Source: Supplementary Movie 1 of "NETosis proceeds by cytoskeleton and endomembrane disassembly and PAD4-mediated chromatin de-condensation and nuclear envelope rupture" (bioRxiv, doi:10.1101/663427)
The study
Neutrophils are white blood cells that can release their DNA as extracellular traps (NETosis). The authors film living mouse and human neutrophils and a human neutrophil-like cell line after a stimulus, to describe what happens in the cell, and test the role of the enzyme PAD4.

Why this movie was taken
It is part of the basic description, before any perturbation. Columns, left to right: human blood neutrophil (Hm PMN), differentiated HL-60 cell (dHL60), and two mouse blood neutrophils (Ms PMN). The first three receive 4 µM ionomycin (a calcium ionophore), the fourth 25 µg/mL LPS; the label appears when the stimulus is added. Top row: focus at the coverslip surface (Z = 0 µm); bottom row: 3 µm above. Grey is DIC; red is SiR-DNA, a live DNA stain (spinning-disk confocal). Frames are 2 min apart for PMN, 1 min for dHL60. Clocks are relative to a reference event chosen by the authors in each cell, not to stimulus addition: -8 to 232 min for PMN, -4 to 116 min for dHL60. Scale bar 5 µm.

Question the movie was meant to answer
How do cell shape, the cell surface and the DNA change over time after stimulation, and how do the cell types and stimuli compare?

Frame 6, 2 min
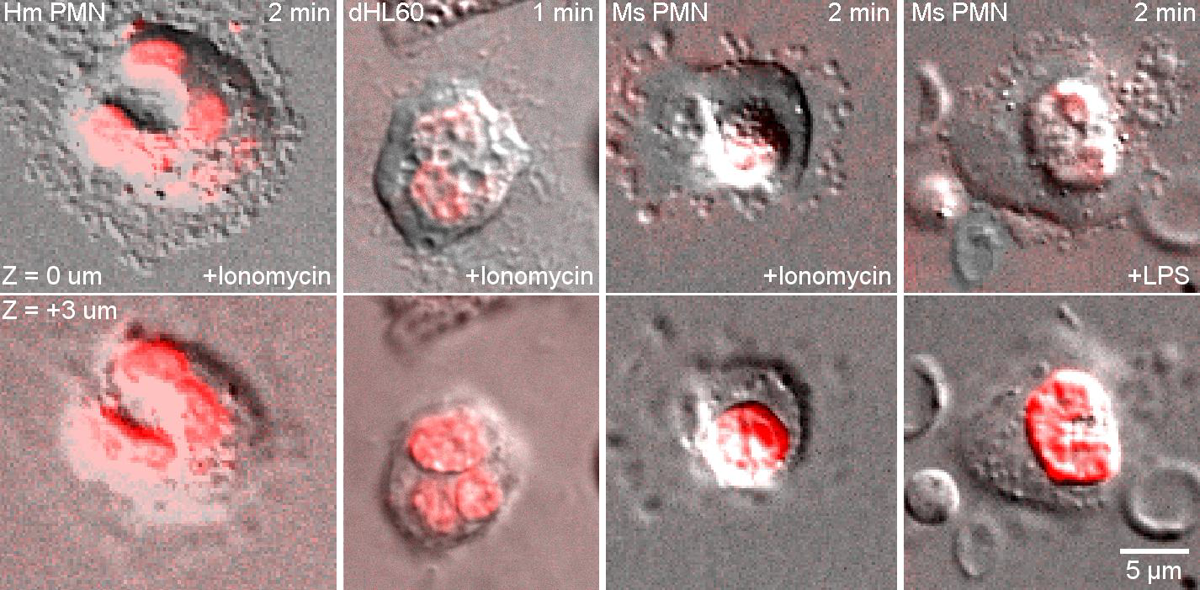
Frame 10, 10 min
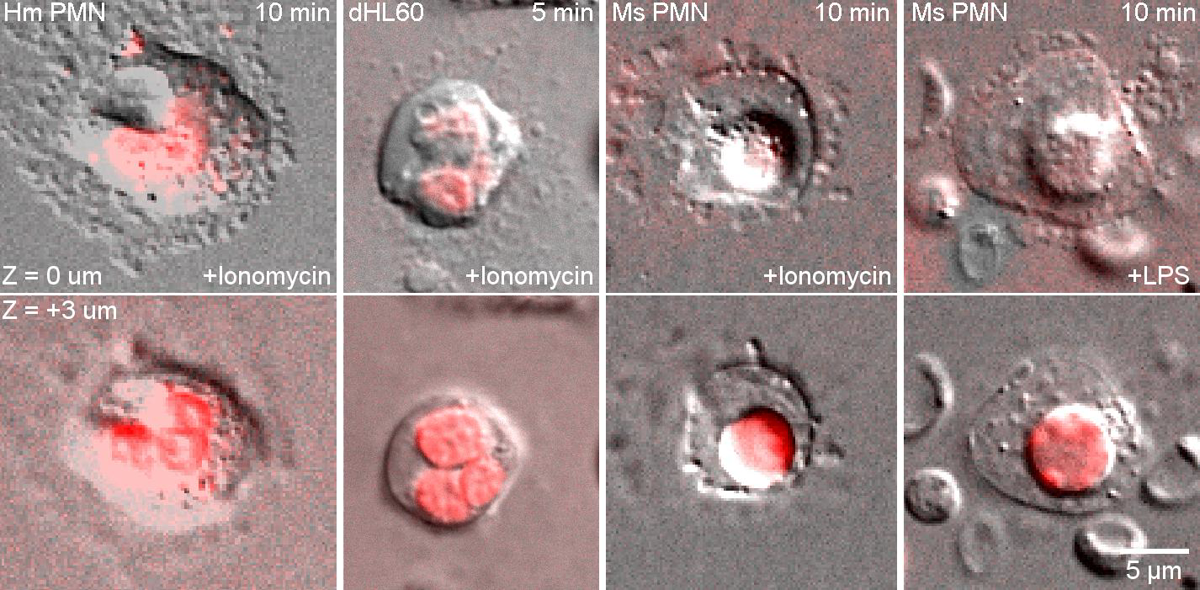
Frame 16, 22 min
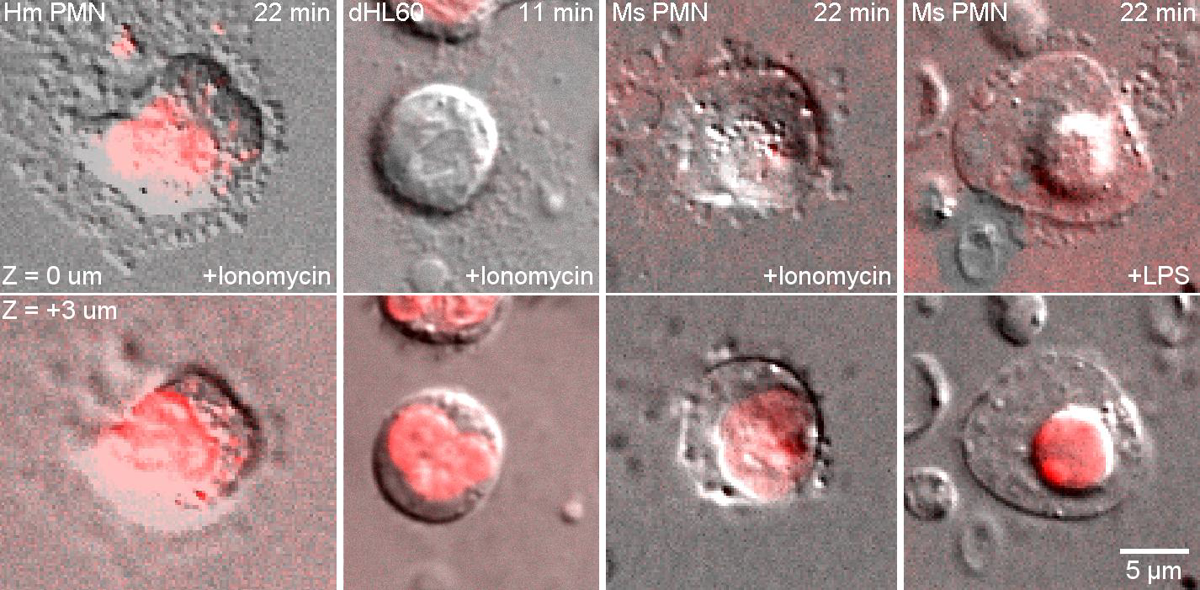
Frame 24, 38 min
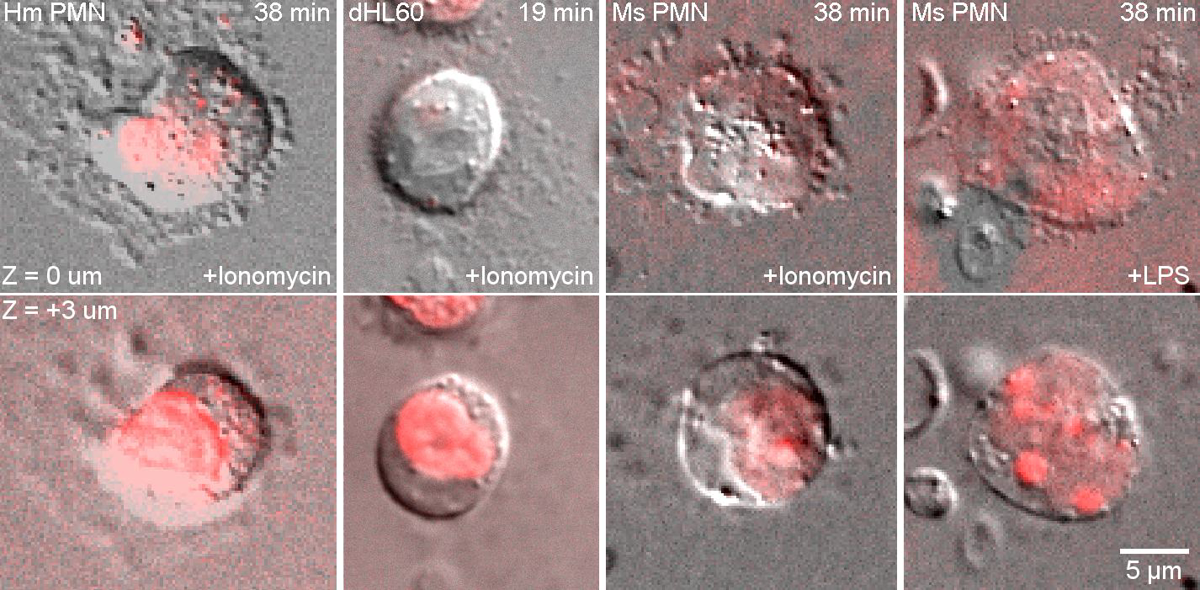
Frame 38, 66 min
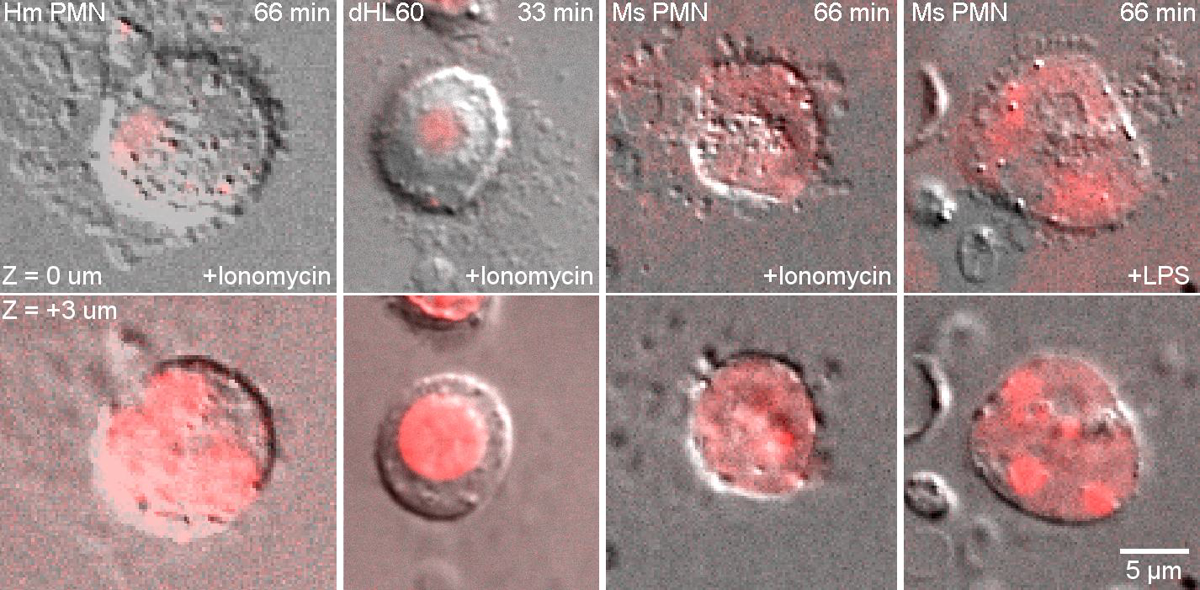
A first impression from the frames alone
DNA expands in two steps, halting for over half an hour on one side of the cell with clear cytoplasm still open. Seen: after 18-20 min the DNA is larger, paler and mottled but stays on one side until 56 min. By 58 min it fills the cell as the body narrows. Free chromatin would be expected to keep swelling into available cytoplasm, so something held it. Inference: the first step may be nuclear swelling inside a stretched but still continuous envelope or lamina, with rupture only at 58 min, or chromatin may be held by a residual cytoskeletal cage. That would move the true envelope rupture from 20 to 58 min and make it almost simultaneous with the first DNA bud outside.

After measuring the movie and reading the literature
Neutrophil DNA spreads in two jumps, not one
In one mouse neutrophil the DNA nearly doubled its area in two minutes, crept for 36 minutes while one side of the cell stayed clear, then spread into that side; a similar two-step course was seen in 2 of 3 such cells, but no marker in either shows what happened at each step.

What was not tested comes first. The pausing cell carries no envelope, lamin, cytoskeletal or permeability marker, so the cause of each step is inferred. The only mouse cell with an envelope marker that I followed did not pause.

When a neutrophil makes an extracellular trap, its nucleus rounds, the envelope tears, chromatin swells into the cytoplasm and later the cell bursts. The first reader saw the swelling come in two stages in one ionomycin-treated mouse cell and suggested the envelope stayed whole until the second.

The two stages are there. DNA area rises 1.84-fold between 18 and 20 min, and another 20% between 56 and 62 min, when DNA enters left cytoplasm that had stayed near background. But 'halt' is too strong: in between, area grows 45% upward and to the right. Only the left front is held, and its edge softens while its DIC contour fades.

The pause recurs in 2 of 3 ionomycin wild-type mouse cells. In Movie 16 DNA area goes from 13127 px (18 min) to 18877 px (24 min), shrinks to 16999 by 44 min, then steps to 19019 at 46 min with a change in cell shape. Movie 17's cell takes one step, as do the LPS and dHL60 cells; the human cell is gradual. That is 2 of 6 overall.

Is the first step rupture? In Movie 17 the ER-dye rim breaks up in the very frame of the DNA jump and DIC loss; lamin gaps are present in 83% of fixed mouse cells by 10 min, with remnants on one side; the authors box 20 min as DNA release. Against this, jump size varies widely (x1.28 to x2.9), dilution could also flatten DIC, and a left contour persists. I favour rupture at 20 min, about 70%; an intact stretched envelope remains possible.

The second step is less certain. A small bud seems to cross the edge at 58 min (by eye), suggesting membrane failure, but the DIC change is modest and the authors date DNA release outside the cell to 92 min here and to 148 min in Fig 5A. Permeabilization without much egress is possible.

The paper shows both ends of this sequence and skips the middle; its model draws one rapid expansion. Figure S4 was not opened. Neubert et al. already describe envelope tearing, swelling and delayed membrane rupture. What is left is a small refinement: a variable, one-sided pause. Lap2b or lamin plus dextran and DNA z-stacks in many cells would decide its cause; NLS-GFP alone would not, since NLS-mCherry leaks before DNA release (one dHL60 cell).

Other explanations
1. Envelope stretched but continuous until 58 min (first reader), about 18%. For: DIC crescent and smooth left contour at 20-30 min; no marker excludes it. Against: near-doubling of sectional area in 2 min needs a membrane reserve in an already round nucleus (inference; flattening could supply some); edge becomes a ramp; lamin gaps common by 10 min; Movie 17 analogy, n = 1.
2. Residual vimentin/actin cage holding released chromatin, about 10% as main cause of the pause. For: dense central vimentin remains. Against: actin, microtubules and peripheral vimentin are lost by about 10 min. Untested here; compatible with rupture at 20 min.
3. DNA already on the left in another plane, tilt or rounding, about 10%. Below: coverslip-plane red rises slowly to about 12 and then to about 20, against it. Above: untested.
4. Step 2 is mainly cell shrinkage round static DNA, about 12%. For: visible change of outline in both two-step cells. Against: left probe and front advance of about 1.8 µm.
5. Focus or display artefact, under 5%: both steps persist, show in DIC and red, with stable background.
(Rivals 2-4 concern the pause or step 2 and are not exclusive of rupture at 20 min, so figures do not sum to 100%.)

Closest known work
Nearest opened: PMC6138659 (Neubert 2018; passages). Human neutrophils, PMA, also LPS and ionophores: chromatin area over time; lamin B1 tears on at least one side at the start of expansion; chromatin swells to the membrane (t1 56, t2 82 min), cell rounds, membrane ruptures at 116 min. Same: rupture at onset, swelling, delayed membrane rupture. Left as new: only the pause with one side of the cell open and a second step, in 2 of 3 mouse cells; I read passages, not every supplementary movie, so it may be visible there.
Source preprint 10.1101/663427, opened as stated. PMC7132277 (published version) could not be opened. PMC10418979 and PMC8899566: search openings only, not opened.

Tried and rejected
Cell-outline segmentation: unstable before step 2 (11,000-23,000 px), not used. Total red as DNA conservation: rejected, DIC saturation masks a third of nuclear pixels before step 1. The x1.85 jump as a rupture signature: weakened, Movie 16 gives x1.28 and LPS x2.9. DNA egress as the universal cause of step 2: weakened, authors' NETosis times are much later in both two-step cells. NLS-GFP as decisive test: weakened by Fig 6. Duplicate frames: none. Movie 5: coverslip plane without DNA, cannot test the pause.

